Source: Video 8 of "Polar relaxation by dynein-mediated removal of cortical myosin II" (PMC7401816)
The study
The authors film one-cell-stage C. elegans embryos by fast spinning disk confocal microscopy and test how the mitotic spindle, its astral microtubules and motor proteins relate to the actomyosin network of the cell cortex during cytokinesis.

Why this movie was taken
It is an example of the two-colour recordings used to look at microtubules and cortical myosin II together. The embryo carries NMY-2::tagRFP-T (non-muscle myosin II) and tubulin::YFP (microtubules); no RNAi or drug is mentioned. It is held on a coverglass without being flattened and imaged at the midplane (five z-slices, 0.5 µm steps). Top panel: tubulin, inverted greyscale (dark = more signal). Middle: merge, tubulin green, myosin II magenta. Bottom: myosin II, inverted greyscale. One frame every 1.60 s; printed clock 0.0 to 238.4 s; the methods say such recordings began immediately after anaphase onset. Scale bar 10 µm. The embryo's ends are not labelled; the paper's plots put anterior on the left.

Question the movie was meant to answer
How are microtubules and myosin II arranged in the midplane over this period, and does the myosin II signal at the cortex change in relation to the microtubules?

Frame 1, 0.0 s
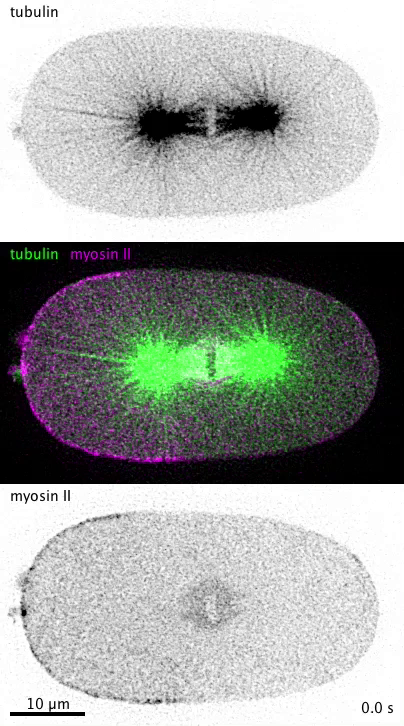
This is a one-cell C. elegans embryo about to divide. Microtubules grow from two centrosomes, forming the spindle that separates the chromosomes and the asters that reach toward the cortex. Beneath the membrane, non-muscle myosin II (NMY-2) pulls on actin filaments to generate contractile tension. From other work, the midzone and asters jointly position cytokinesis: RhoA is activated at the equator and recruits myosin there, while asters tend to keep contractility low near the poles. Cortical dynein pulls on astral microtubules, more strongly at the posterior. Following both proteins can show whether cortical myosin changes where and when microtubules approach.

The spindle is now at the metaphase-anaphase transition. Tubulin fills two half-spindles split by one narrow gap, where unlabelled chromosomes probably still sit as a single plate, so the sister chromatids have not visibly parted. The plate already lies slightly off-centre, away from the myosin-rich end. Astral microtubules radiate from both poles, some extending far toward that end. Cortical myosin lines that half in patches and is sparse elsewhere, the anterior cap expected from PAR polarity; what is probably a polar body at the same end agrees. No equatorial myosin band or furrow exists yet. The faint myosin haze around the chromosomes is probably soluble protein in the spindle region.

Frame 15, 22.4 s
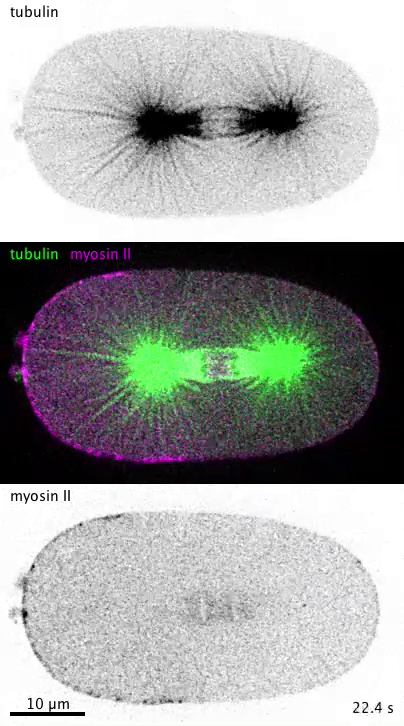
The embryo is now in anaphase: the sister chromatids have separated and are moving apart as the spindle elongates. The single gap widened within seconds, and by about 8 s two pale stripes, probably the chromatid sets excluding soluble myosin, had split within the central haze. They now lie roughly 4 µm apart. The posterior pole has shifted toward its end while the anterior pole has barely moved, so much of the separation comes from pole movement (anaphase B). This fits stronger posterior dynein pulling, as does slight sideways swinging of that pole. Microtubules bridge the gap, most clearly along its edges, and are probably the start of the midzone.

Astral microtubules look more distinct, and several from the anterior aster extend close to the cortex. Cortical myosin has not visibly responded: the anterior cap persists, with no equatorial band or furrow. Any cytokinetic signalling has therefore not yet produced detectable myosin accumulation.

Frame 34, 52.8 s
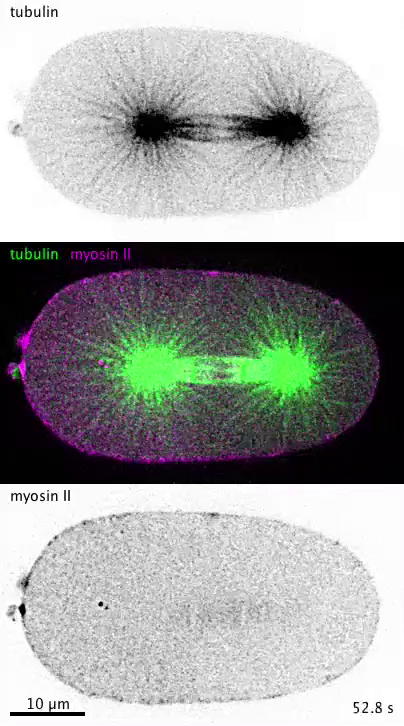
The embryo is moving through later anaphase, and myosin is now changing at the cortex and in the cytoplasm. The poles have separated from about 17 to 18.5 µm, and the half-spindles have thinned, leaving a longer midzone of microtubule bundles. The posterior pole swung to one side by about 38-43 s and returned near the axis by 53 s, while the anterior pole tilted slightly the other way. This is the rocking expected when dynein on opposing cortical sites pulls unequally.

An NMY-2 punctum appeared about 2 µm beneath the posterior-lateral cortex at 24 s and ran toward the posterior pole, closing from about 10 to 4 µm by 40 s (near 0.45 µm/s). Such a directed run suggests dynein carrying cortical myosin along an astral microtubule, although none is resolved beneath it. Other puncta collected on the anterior side of the anterior aster and largely stayed there.

A small NMY-2 patch appeared at about 38 s on one flank, near mid-length and between the asters, and strengthened in place. No myosin trail leads to it from the fading anterior cap, so local recruitment by equatorial RhoA is more likely than delivery by flow. The patch arose on the side the posterior pole swung toward, which one event cannot show to be causal. There is still no complete equatorial band or furrow.

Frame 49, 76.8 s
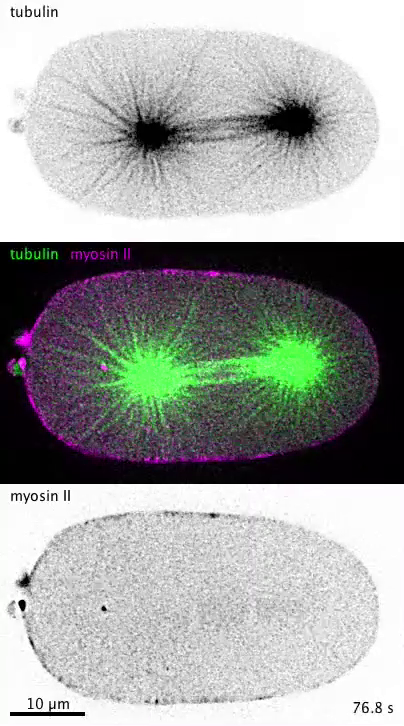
The embryo is in late anaphase, and cortical myosin is building up around mid-length before any ingression. The poles have separated from about 18.5 to 19.6 µm, almost entirely by posterior pole movement, and the midzone has thinned into fewer, sparser bundles. The posterior pole swung to one flank by about 61-64 s, came back near the axis, then swung out again as the anterior pole tilted the opposite way. This repeated rocking fits unequal dynein pulling.

The first NMY-2 patch has stayed in place, while from about 69 s more myosin lines the cortex just anterior to it, also appearing in place. On the opposite flank, small patches drift from the posterior side toward mid-length at roughly 0.05-0.1 µm/s. Both inputs therefore seem to operate: recruitment from the cytoplasm, probably RhoA-driven, and anterior-directed cortical flow. In other embryos equatorial myosin comes mainly from the cytoplasm, with flow contributing little (PMC7546906).

A long astral microtubule or bundle from the anterior aster reached almost to the first patch at about 72-74 s and was much less distinct by 77 s. The patch was already established and did not visibly change. The enrichment sits slightly anterior to the spindle midpoint and remains uneven, with no furrow.

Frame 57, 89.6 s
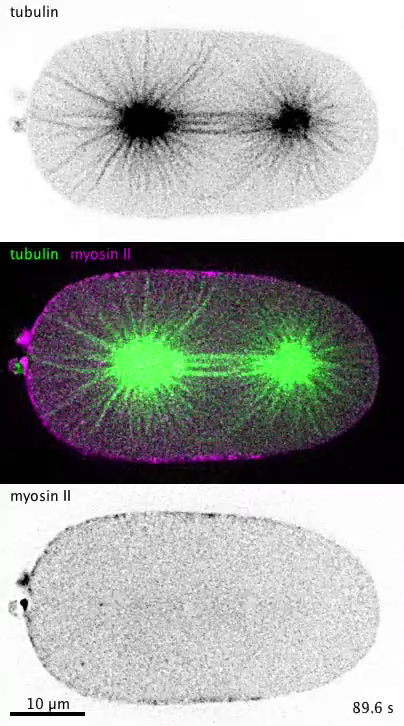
The spindle has swung back onto the embryo's long axis and its lengthening has paused. The posterior pole stayed displaced until about 83 s. Both poles then returned, the anterior one mostly between 85 and 88 s, while their separation stayed near 20 µm. Dynein pulling now looks more balanced between flanks, at least for the moment. The midzone persists as a few straight bundles. The anterior aster has become denser and the posterior centrosomal mass smaller and ragged, possibly early centrosome remodelling, although tilt out of the imaged slices could produce both.

An NMY-2 focus is leaving the anterior-lateral cortex. It sits at the cortex at about 83 s, lies just beneath it by 85-86 s and has moved several micrometres inward toward the anterior pole by 90 s. This probably shows dynein pulling a piece of the contractile cortex inward along an astral microtubule.

By 88-90 s an anterior microtubule or bundle again curves toward the first NMY-2 patch, which persists, so its approach does not remove that patch. Myosin is also becoming more continuous on the opposite flank, so both sides of the presumptive equator are now enriched, consistent with RhoA-driven recruitment and anterior-directed flow. The cortex has not yet furrowed.

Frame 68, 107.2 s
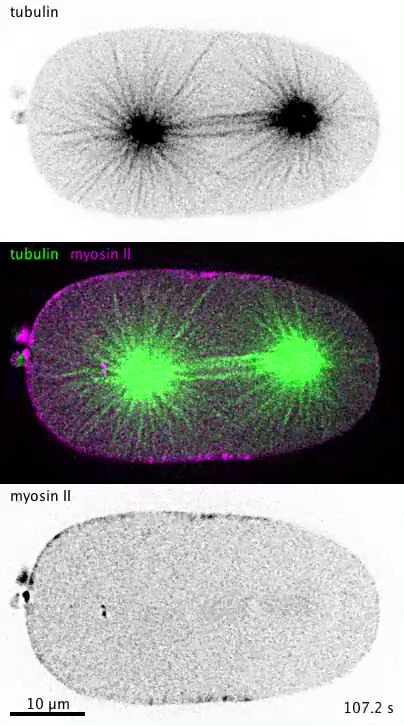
Cortical myosin is being carried inward while the spindle still rocks. The NMY-2 focus that left the anterior-lateral cortex ran on toward the anterior pole at nearly 1 µm/s, closing from about 11 to 6.7 µm by 94 s; it lay along or beside an astral microtubule for part of the run, then lingered near 6 µm and vanished after about 102 s. Its speed and direction fit dynein transport.

The poles stayed near the long axis until about 101 s. The posterior pole then swung toward the flank carrying the first NMY-2 patch as the anterior pole moved the other way. The posterior centrosomal mass, ragged until about 93 s, became dense by 99 s while the anterior one shrank. This swap favours tilt through the imaged slices over centrosome remodelling. Pole separation rose by about 0.5-0.7 µm, some of it perhaps from the same tilt.

Microtubules from both asters extend into the equatorial cytoplasm on the opposite flank, where some appear to cross. The anterior microtubule or bundle ends close to the first patch, which persists. Myosin on the opposite flank forms discrete patches that drift toward the anterior at about 0.05 µm/s, so cortical flow adds to local recruitment there. There is no clear furrow. Other NMY-2 puncta stay close to the anterior aster.

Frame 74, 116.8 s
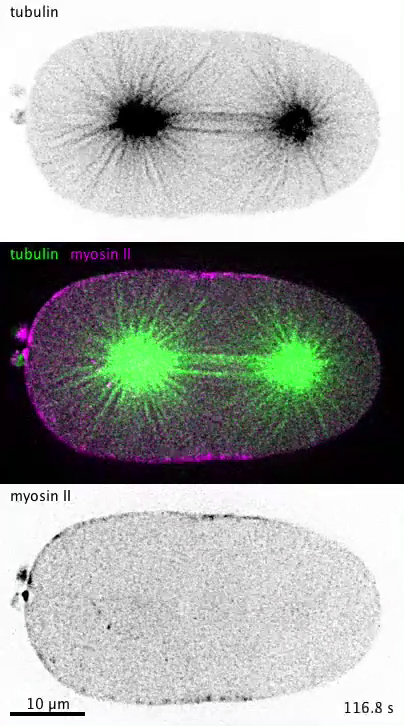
The spindle has swung back onto the long axis while lengthening only slowly. The anterior pole moved about 1.6 µm toward the flank carrying the first NMY-2 patch, while the posterior pole returned a shorter distance the other way and pole separation rose by about 0.5 µm. Dynein therefore still pulls unequally across the flanks, with a small net outward pull on the poles. The midzone is now two well-separated bundles.

The posterior centrosomal mass became smaller and perforated after about 113 s, while the anterior one became denser. This repeats the 85-90 s pattern, supporting tilt through the imaged slices, although early posterior centrosome disassembly may contribute.

The anterior microtubule or bundle aimed at the first patch now ends farther from the cortex, having shortened or left the slices. The patch persists, so it does not depend on that visible microtubule. Myosin lines both flanks near mid-length more evenly, consistent with continued RhoA-driven assembly, but no clear furrow has formed. Beside the anterior aster, a third NMY-2 punctum appeared at about 112 s as the earlier pair dimmed, so new puncta are still arriving or entering the imaged slices.

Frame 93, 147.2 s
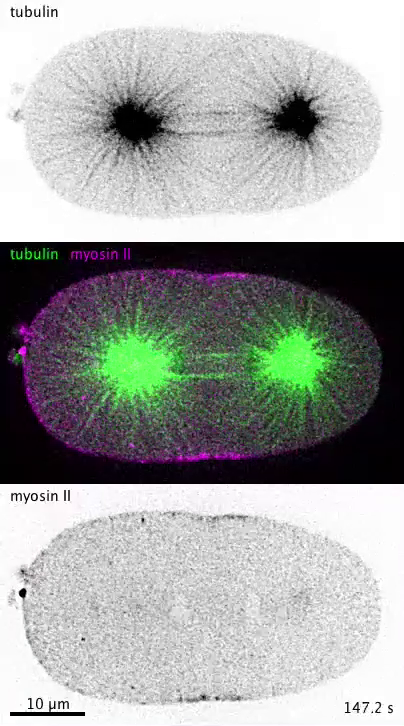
The embryo is beginning to furrow. The cortex at the first NMY-2 patch started to sag inward by about 125-135 s and dips clearly by 142-147 s, close to the spindle midpoint, so contractile tension there is probably starting to pull the membrane in. The opposite flank has gathered its myosin into denser patches near mid-length but shows at most slight flattening, making the onset one-sided. Myosin posterior to the furrow site creeps toward it on both flanks, at a few hundredths of a micrometre per second, so anterior-directed flow helps concentrate it. The anterior cap has lost roughly 40% of its signal on the leading flank while cytoplasmic NMY-2 stayed steady, so polar cortex is losing myosin and bleaching is not the main reason.

The spindle has lengthened only from about 20.8 to 21.7 µm, and its rocking is now small, suggesting that pulling forces are more balanced. The midzone bundles have become fainter. Pale, NMY-2-poor areas inside each pole are probably the chromatid sets or re-forming nuclei, about 10 µm apart.

The posterior centrosomal mass became dense again by 131-138 s, arguing against lasting disassembly at that point. Long microtubules from both asters fan toward the equatorial flanks while myosin stays enriched there, so their proximity does not prevent its accumulation.

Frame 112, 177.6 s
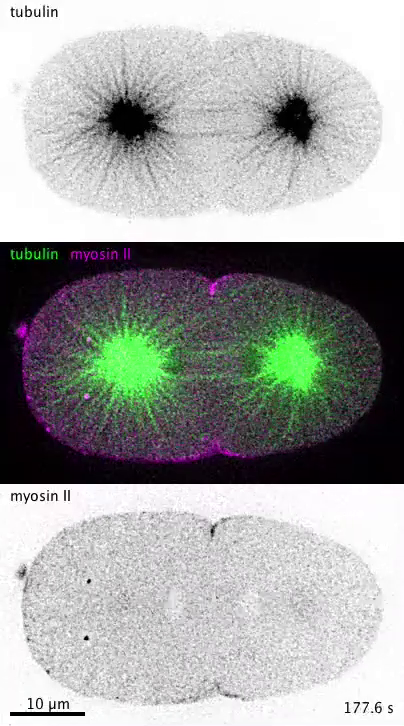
The embryo is now furrowing from both flanks, although unequally. At the first NMY-2 patch, the dip sharpened by about 152-157 s and became a narrow fold roughly 3 µm deep. The opposite flank began to bend inward by about 154 s, indented clearly from about 163-168 s and remains broader. Myosin has condensed from several micrometres of equatorial cortex into the fold tip and adjacent posterior shoulder, and more loosely into the opposite dip. Myosin on both sides of the leading fold now moves toward it, so flow has become convergent and, with contraction, gathers myosin there. This fits the eccentric ring closure known in these embryos, in which ring-directed flow is weaker at the lagging side (PMC10709429).

Both furrows align with the spindle midpoint, slightly posterior to mid-embryo, so the anterior daughter should be larger. Anaphase is nearly finished: chromatid sets remain about 10 µm apart and pole separation changes little. Thin midzone bundles persist, still far from the furrow tips. The posterior centrosome has stretched across the spindle axis since about 157 s while the anterior one stays rounder, probably because cortical pulling is deforming it during disassembly. The earlier NMY-2 puncta beside the anterior aster have gone, and two others now sit 6-7 µm from its centre.

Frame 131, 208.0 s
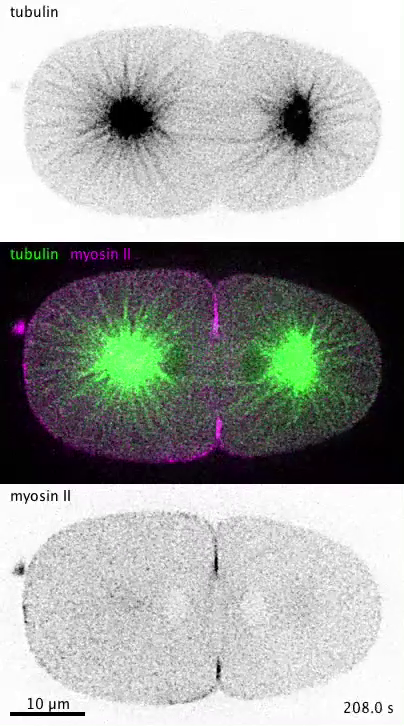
The embryo is closing its contractile ring. The gap between furrow tips has shrunk from about 19 to 10 µm in 30 s. The leading furrow, at the first NMY-2 patch, advanced about 6 µm and the opposite one about 3 µm, so closure remains eccentric. NMY-2 stays strongest at both tips and trails along the folds as ring contraction draws membrane inward. The myosin on the later furrow's posterior shoulder entered its fold by about 192 s, supporting cortical flow, while the anterior shoulder remains lined.

The leading tip is now only a few micrometres from the fading midzone, where one bundle remains clear; the ring has not visibly compressed it. Pole separation is nearly unchanged, so ingression no longer accompanies spindle lengthening. The NMY-2-poor areas have become larger and rounder, probably re-forming nuclei in telophase. The posterior centrosome remains stretched and perforated, consistent with pulling during disassembly.

One NMY-2 punctum, parked about 6 µm from the anterior pole until roughly 185 s, then ran into the dense centre of the aster, reaching about 2.5 µm by 200 s before fading, as expected for dynein-driven transport toward microtubule minus ends. The other faded where it was, so not every punctum is carried in.

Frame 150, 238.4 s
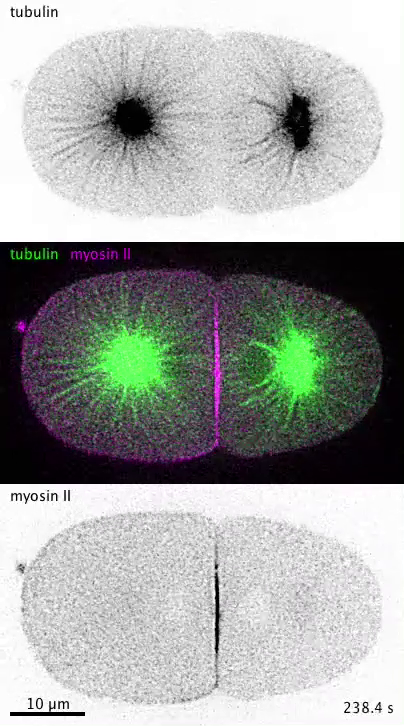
The embryo has now partitioned in the imaged plane, and NMY-2 spans the boundary between the two daughters. The gap between furrow tips fell to roughly 8 µm by 218 s. A myosin haze then filled it by 224 s and condensed into a continuous line by 229-234 s. The haze is probably ring from above and below entering the imaged slices as it closed. The gap filled near mid-width, so the later furrow largely made up its lag. A tiny opening or intercellular bridge could remain; abscission is not shown.

Myosin stays densest along the central boundary while the anterior and lateral cortex fades. The anterior daughter (AB) is larger than the posterior (P1), as predicted, and their outer groove has become shallower, probably as they press together.

Midzone microtubules are now barely visible, without an obvious midbody. The anterior centrosome has shrunk and the posterior one narrowed into a transverse bar, consistent with continuing disassembly under pulling. Posterior microtubules curve around the re-forming nucleus toward the boundary, where myosin persists.

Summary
Dividing C. elegans embryos use the spindle midzone and asters to position cortical RhoA, which recruits myosin II for contraction, while dynein pulls the asters (from other work). Here, the embryo began near the metaphase-anaphase transition with an anterior NMY-2 cap and no equatorial band. Chromatids separated within about 8-22 s. The poles moved from roughly 14 µm apart at 0 s to about 20 µm by 90 s and near 22 µm by 147 s, with early separation mainly through posterior pole movement and rocking that subsided by about 147 s.

NMY-2 puncta moved from beneath the cortex toward both poles: toward the posterior at 24-40 s and, from a focus that left the anterior-lateral cortex, toward the anterior at 83-94 s. NMY-2 appeared as a patch on one flank at about 38 s, then lined both equatorial flanks by 90-117 s, helped by slow anterior-directed flow, while the cap faded. The first furrow sagged at that patch from 125-135 s and dipped clearly by 142-147 s; the opposite flank followed from about 154 s. The tips closed eccentrically until NMY-2 spanned the plane by 229-234 s. Nuclei probably re-formed as the midzone faded. The larger anterior and smaller posterior daughters were separated in this plane; abscission was not shown.

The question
Largely answered for arrangement, partly for mechanism. Microtubules form two asters joined by a thinning midzone, while cortical myosin shifts from an anterior cap to equatorial flanks, furrow tips and the daughter boundary, aligned with the spindle midpoint. At the polar and lateral cortex, myosin also leaves as puncta that travel toward the aster centres at about 0.45-1 µm/s, the anterior one along or beside an astral microtubule. Companion recordings describe the same pole-directed motion in unperturbed embryos and its loss after dynein heavy chain or LIN-5 depletion, so dynein at the cortex probably strips myosin from it. At the equator, a microtubule approached the first patch (72-74 and 88-107 s) without removing it.

The cap faded far more than cytoplasmic NMY-2, so bleaching is not the main cause. Stripping, flow and lower RhoA activity could all contribute. Dynein-mediated stripping has been proposed to promote polar relaxation, but asters also deplete the RhoA activator ECT-2 from posterior cortex without needing dynein (PMC9799973). A few puncta in one midplane cannot show how much myosin each route removes.

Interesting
1. NMY-2 puncta differed in behaviour: some ran toward a pole, while others sat 5-8 µm from the anterior pole for tens of seconds and one of these later ran in. They may be cortical myosin with or without attached membrane, sometimes disengaged from dynein; in other work, cortical dynein pulls membrane invaginations toward the poles, more often at the posterior (PMC2924899). Their inward runs are clear, their contents uncertain. Whole-volume imaging with a membrane marker and tagged dynein, comparing puncta flux with cap loss in control and lin-5(RNAi) embryos, would test whether stripping is large enough to matter.

2. The first NMY-2 patch marked the leading furrow about 90 s before ingression. An early local imbalance may bias eccentric closure, alongside the known weaker ring-directed flow at the lagging side (PMC10709429). The coincidence is clear, the cause uncertain. Whole-cortex imaging of many embryos with a RhoA sensor and local optogenetic RhoA activation would test it.

3. The posterior centrosome stretched transversely from about 157 s and became a bar by 238 s, while the anterior one stayed rounder. This matches the known flattening by microtubule pulling (PMC13643532), and GPR-1/2 depletion slows posterior disassembly (PMC5829501). Whether the same force generators flatten the centrosome and strip cortical myosin is open; measuring both in the same gpr-1/2(RNAi) embryos, with an SPD-5 tag that preserves flattening, would show it.

